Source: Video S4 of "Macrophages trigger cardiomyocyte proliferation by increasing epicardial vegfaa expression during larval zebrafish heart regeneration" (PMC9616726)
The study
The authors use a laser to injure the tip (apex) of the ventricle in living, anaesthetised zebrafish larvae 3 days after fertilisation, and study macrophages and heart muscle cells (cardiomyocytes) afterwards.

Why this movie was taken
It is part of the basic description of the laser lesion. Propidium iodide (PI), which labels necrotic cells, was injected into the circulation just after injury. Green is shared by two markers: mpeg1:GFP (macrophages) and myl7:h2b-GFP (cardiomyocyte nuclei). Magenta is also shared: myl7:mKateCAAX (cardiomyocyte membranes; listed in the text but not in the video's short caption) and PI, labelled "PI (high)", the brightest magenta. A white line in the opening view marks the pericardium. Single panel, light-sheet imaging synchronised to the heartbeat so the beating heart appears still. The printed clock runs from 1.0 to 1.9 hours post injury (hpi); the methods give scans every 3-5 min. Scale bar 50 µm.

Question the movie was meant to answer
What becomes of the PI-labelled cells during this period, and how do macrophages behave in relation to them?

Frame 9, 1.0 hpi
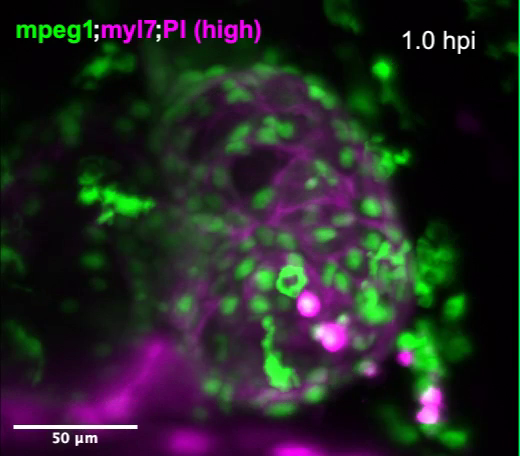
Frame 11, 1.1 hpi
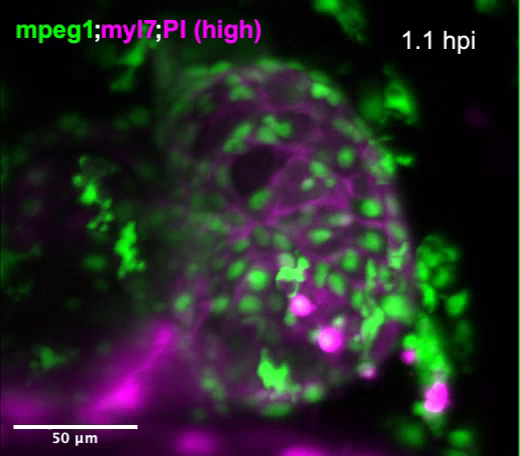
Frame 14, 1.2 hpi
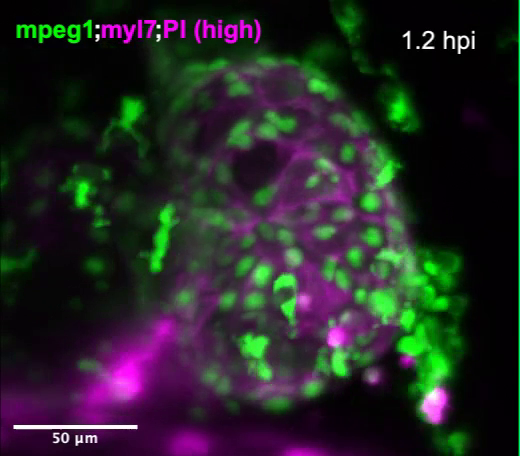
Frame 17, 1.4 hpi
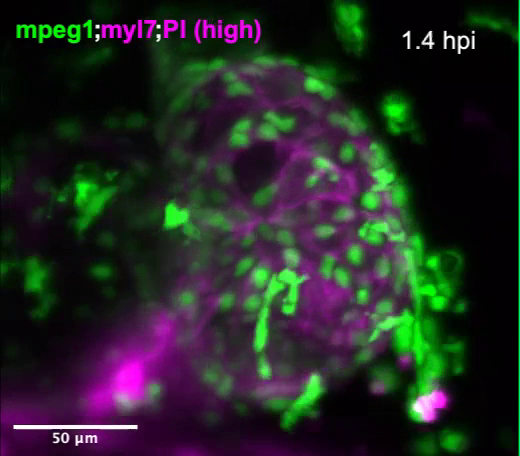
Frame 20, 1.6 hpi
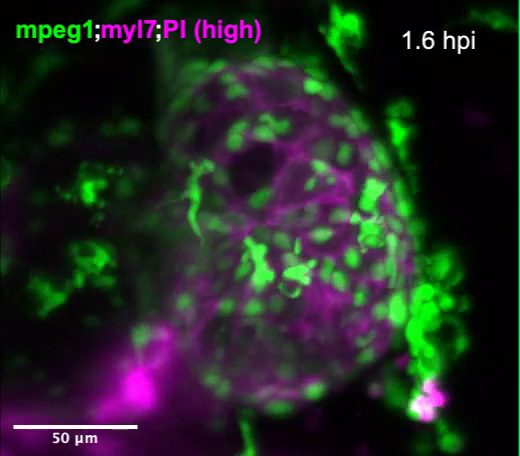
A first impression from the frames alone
PI falls steeply just after a macrophage process overlies the corpse, then a pale body appears on that macrophage. Seen: in frame 13 the corpse's macrophage-facing side is whitened by overlapping GFP. In frame 14 only a small dim remnant remains. In frames 15-16 a small pale, partly PI-positive body sits on the upper edge of the same macrophage, and by frame 17 it is gone. Established: macrophages can nibble necrotic cells, and phagosomal acid and nucleases can degrade cargo. Inference: the last remnant may have been pulled in and digested within one or two scans, so sampling every few minutes could make efferocytosis look like disintegration in place.

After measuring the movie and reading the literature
Dead heart cells fade while macrophages touch them
In one injured zebrafish heart, both labelled dead cells inside the muscle faded where they lay while a macrophage touched them in the image, and the small pale speck that appeared on one macrophage is too faint to show that it had eaten the remains.

What cannot be tested comes first: no macrophage-free PI movie, 3D stack or separate colours exist here, so the cause of the fading is open. Everything below comes from one larva.

Both labelled dead cells inside the muscle (2 of 2) lose their propidium iodide where they lie. The one beside the ring-shaped macrophage changes little to frame 12, then roughly halves per scan from frame 13 (ratios 0.52, 0.50, 0.57); the other follows about two scans later (0.77, 0.55, 0.44). The cores are saturated early, so the onset may look sharper than it is. A bright green process overlies the first corpse in frame 13.

Uptake of the last remnant does not follow. The macrophage abutted the corpse already in frames 9-10. In frames 12-16 the corpse stays within about 1 µm, and in frame 15 it is still in place while the pale body sits about 12 µm away. The body's green is real. Its magenta is not distinguishable from background: 91 of 725 newly green edge spots elsewhere are as strong, and its disc excess is below the 95th percentile of random discs and about 2% of the signal lost. I infer a macrophage bleb or debris over magenta muscle.

Some measurements go the other way. Magenta at the body's own pixels peaks in frame 15 and is high among macrophage-edge pixels; a contrast detector flagged it in frame 16; and the corpse moved about 2 µm toward the macrophage in frames 9-12, before the fall. A small nibble therefore remains possible.

Contact and loss do not map simply. One large pericardial PI body is touched in all 18 scans and stays bright, though saturated; one expelled body fades with contact in 1 of 12 scans, but may leave focus; one small pericardial body fades while touched.

The paper already reports disintegration 'independently of macrophage contact', and Fig. S2B shows these corpses. What is left is a caution: 2 of 2 in-place corpses are touched in projection while they fade, so they do not prove independence. Fly macrophages engage necrotic corpses that usually burst before clearance (PMC11392819), and nucleases can degrade necrotic chromatin without leukocytes (PMC6962235).

Decisive test: PI half-life of in-place corpses in irf8 mutants, with unsaturated 3D imaging and separate colours. Verdict: real fading, already reported; uptake of the remnant not supported.

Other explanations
A. First reader: the last remnant was pulled in and digested in 1-2 scans. About 5%. For: adjacency, timing, overlap; PI loss in phagosomes is plausible. Against: the remnant is in place in f15 while the body exists; no path seen; magenta not above matched spots (91 of 725 as strong).
B. A small nibble around f13-14, most PI lost in place. About 10%. For: f13 overlap, whitish body in f15, the a check and 12 results above. Against; overlap may be projection only. The test needed (3D, separate colours) cannot be run.
C. Contact-assisted disintegration (rupture or nuclease) without uptake. About 12%. For: 2 of 2 in-place corpses touched during the fade. Against: abutting in f9-10 without steep loss; 1 of 1 large pericardial body touched for 18 scans without visible loss; 1 of 1 expelled body fades (134 to 61, f9-20) with contact in only 1 of those 12 scans, though it moves and may leave focus; the small pericardial body, touched in 9 of 9 scans to f17, fades, which fits either view. Needs macrophage-depleted larvae; cannot be run.
D. Bleaching, focus or display change. About 3%. Mean red is flat in f10-17 (36-37) and the two corpses fall at different times. Rotation or sinking out of the imaged volume cannot be fully excluded in a projection.

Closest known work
Nearest: PMC9616726 (source, opened). Same corpses and same loss, read as disintegration independent of macrophage contact. Left as new: only the caution that 2 of 2 in-place corpses are touched in projection while fading.
PMC11392819 (opened; Drosophila embryo): macrophages envelop necrotic corpses, rarely ingest them whole (<10% within 1 h), and corpses usually burst before the debris is cleared. Same: contact with a necrotic corpse that disintegrates. Differs: annexin V, fly epithelium, visible deformation and puncta in macrophages, not shown here.
PMC4553390 (opened; zebrafish spinal cord): microglia engulf laser-killed neurons, on average 27 min, with cargo visible inside and then fading. Differs: other tissue and death marker, clear internal signal.
PMC13649258 (opened): DNase activity in phagocytic cups before closure, in culture; possible mechanism for rival C, untested here.
PMC6962235 (opened; review): DNase I, C1q and plasmin degrade necrotic chromatin even without leukocytes; fits in-place loss.
PMC7604347 (opened; same injury model): PI marks necrotic myocardium; no PI clearance course in the passages read.

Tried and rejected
Movement of the remnant toward the macrophage during the fall: none beyond about 1 um; an earlier 2 um shift in f9-12 is reported. Excess magenta in the pale body: within background against random discs and matched newly green edges; high against all macrophage-edge pixels (99.6th percentile), though 23 macrophage-edge spots elsewhere exceed +25; flagged by a local-contrast detector in f16, which missed the f15 body because of its filters. The same magenta measure readily detects both corpse declines, so it works for strong signals; a weak cargo could be missed. Fixed-disc flux was contaminated by neighbours and not used for ratios. Peak tracking at f16-20 in a check follows background, so fixed positions or centroids were used. The expelled and small pericardial tracks are unreliable after about f21 and merge. Global dimming: no. Frames 1-8 are a labelled title hold.

